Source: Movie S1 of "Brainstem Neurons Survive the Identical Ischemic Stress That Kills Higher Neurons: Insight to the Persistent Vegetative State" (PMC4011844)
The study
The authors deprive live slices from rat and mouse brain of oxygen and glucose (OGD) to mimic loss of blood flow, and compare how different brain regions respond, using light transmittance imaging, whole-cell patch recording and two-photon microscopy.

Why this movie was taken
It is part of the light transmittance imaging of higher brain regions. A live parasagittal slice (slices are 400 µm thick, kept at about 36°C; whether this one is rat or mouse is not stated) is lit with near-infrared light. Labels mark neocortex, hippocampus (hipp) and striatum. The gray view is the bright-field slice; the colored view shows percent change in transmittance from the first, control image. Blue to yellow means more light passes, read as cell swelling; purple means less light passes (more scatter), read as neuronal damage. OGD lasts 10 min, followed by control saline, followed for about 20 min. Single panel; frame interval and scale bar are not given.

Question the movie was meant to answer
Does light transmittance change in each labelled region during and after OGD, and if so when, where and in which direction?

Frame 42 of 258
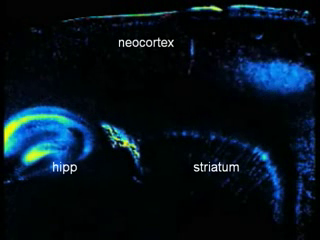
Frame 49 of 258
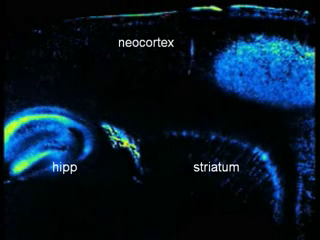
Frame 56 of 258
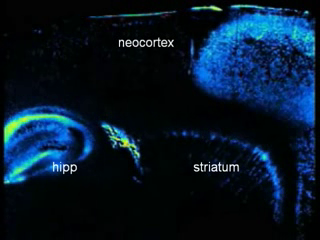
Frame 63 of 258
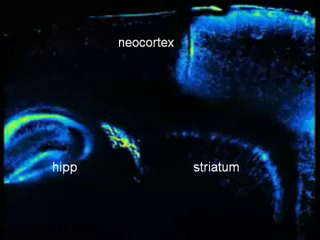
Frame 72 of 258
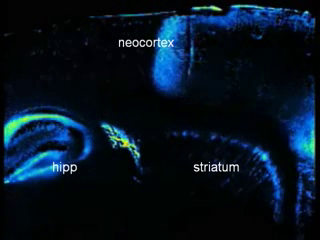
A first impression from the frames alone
A second, slower front of scatter follows the depolarization path, with a lag that seems to grow. Seen: below-control signal in upper-middle layers starts frontally (faint by frames 101-112), then extends rearward (frames 141, 166, 183, 197, 218), as the swelling wave did. By eye, the gap between wave passage and first scatter is about 60-70 frames frontally and about 85-95 at the rear. Inference: injury seems timed from local depolarization, not from a shared clock such as total OGD time or fuel return. A growing lag could mean that tissue depolarized later, with less fuel-free time left, is injured more slowly. The display threshold, compression refreshes and a possibly uneven frame interval limit this.

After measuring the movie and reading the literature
Damage trails the ischemic wave; lag unproven
In one brain slice starved of oxygen and glucose, the optical sign of injury crossed most of the cortex in the order in which a swelling wave had passed, but whether later-hit tissue takes longer to be injured cannot be told, because the answer changes with the threshold and with the unknown time between images.

The decisive test, lag in real minutes, cannot be run: the movie has no timestamps and its colours are thresholded.

When cortex loses oxygen and glucose, an anoxic depolarization crosses gray matter. Cells swell and pass more light; later, transmittance drops below control, which the authors read as injury. The first reader saw the scatter retrace the wave with a growing delay.

The retracing is real over part of this one cortex. In 16 columns where the wave travels rearward, faint scatter begins in wave order (11 of 15 steps later, 4 tied, none earlier), and allowing for final strength or baseline brightness does not remove it. Position along the slice and wave time cannot be separated here. In the 8 frontal columns the order fails: the wave arrives within about five frames, but scatter begins anywhere from frame 105 to 179.

The growing delay is not supported in frame time. The slope of onset on wave time is 0.87 at the faintest level and falls to 0.27 at half of final scatter; growth needs more than 1. The short frontal delay behind the impression belongs to the frontal patch. In the superficial strip, middle and rear tissue turns soon after the wave and the frontal part last.

Later, a shared tempo appears. Thirteen of 13 columns from x=104 to 248 reach one level at frames 200-204, despite wave times 43 frames apart, and hippocampal signals speed up too. Returning saline or wider frame spacing could do this; neither is tested. Legend times suggest uneven spacing, and the Methods passages read give no interval. With an assumed 3.7-fold stretch of late time all slopes exceed 1; with a 2-fold stretch most do not. So growth is neither shown nor excluded.

Movie S2, with ouabain, is not a clean repeat. Wave order holds at every criterion in only 1 of 4 depth bands, the superficial one, where slopes of 1.29-1.60 favour growth; two middle bands do not keep wave order. Ouabain involves no fuel loss, so this cannot support the fuel-free-time idea.

The source paper states that injury scatter arises wherever the front spreads and links weak striatal damage to late depolarization. Figures 1 and 2 show this imaging but no lag. The nearest other paper, PMC6305551, ties tissue edema to depolarization rather than OGD duration. What remains new is a possible slice-wide speed-up, in one slice, on an unknown clock. Low interest.

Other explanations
1. Lag truly grows because late-depolarized tissue is injured more slowly: about 15%. FOR: legend times (frontal AD about 6 min, striatum about 9 min) imply about 2.6 s per frame early, ending near 15 min rather than about 30, so late frames probably span more time (inference); with an assumed 3.7-fold stretch all five criteria exceed 1; S2 superficial slope 1.29-1.60. AGAINST: the stretch is assumed; slopes at four of five criteria stay below 1 with a 2-fold stretch; for x>=120, half-maximum slope is zero or negative under every stretch tried; the S2 superficial case is ouabain, without fuel loss, so it cannot support the fuel-free-time cause.
2. Local timing minor; regional vulnerability, layer or slice-wide clock sets the scatter: about 20%. FOR: frontal columns, half-maximum nearly together over most of cortex, S2 middle bands. AGAINST: order in the 16 travelling columns survives allowance for final amplitude and brightness; at frame 197 the rear had about 5% and frontal about 37% of final scatter.
3. Compression alone: unlikely. Dark tissue refreshed partly at 218 but not at 200; refreshes can still quantise onset.
4. Focus or edge movement for the frontal and superficial parts: possible, not tested; pial movement is visible around frame 200.

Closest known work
PMC4011844 (source; passages, Figs 1, 2, 6, 9 opened): same swelling-then-injury sequence and the late-AD idea for striatum; no lag by position.
PMC6305551 (passages opened) is the nearest other paper: in OGD cortical slices tissue edema is tied to AD rather than OGD duration, starts about 3.5 min after AD and continues on reperfusion. Same local-timing principle; edema, not scatter.
PMC5736969 (passages opened): transmittance rise then fall after AD in OGD cortex, attributed to swelling then beading; no lag along the path in passages read.
PMC3137632 (passages opened): terminal depolarization rapidly causes beading and lowers transmittance.
PMC7643106 (passages opened): commitment to neuronal death lies well after AD and depends on reperfusion delay; not optical lag.
PMC3819273 and PMC8094470, passages opened: beading in the wake of AD; wave area and injury.
Left as new: only a possible slice-wide speed-up of scatter after a wave-ordered faint onset, in one slice and without timestamps.

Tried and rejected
Fixed colour levels, fractions of final value, fixed rows and depth below pia: no robust slope above 1 in frame time. Amplitude and brightness as the whole cause of the order: rejected in travelling columns. Time stretch: the sign of lag growth depends on the assumed factor and start; the script in a check stopped on an error in its second band, and a check repeated the stretch on a fixed-row band. S2 as a repeat: my first reading, that the order simply repeats, was too generous and is withdrawn after counting. Superficial strip in S1: in middle and rear cortex (x 80-152, 10-20 px deep) scatter starts about 17-22 frames after the wave with lag shortening rearward, while the frontal strip turns last; this goes against general growth, though pial movement may contribute. Not run: raw images, OGD of other lengths.

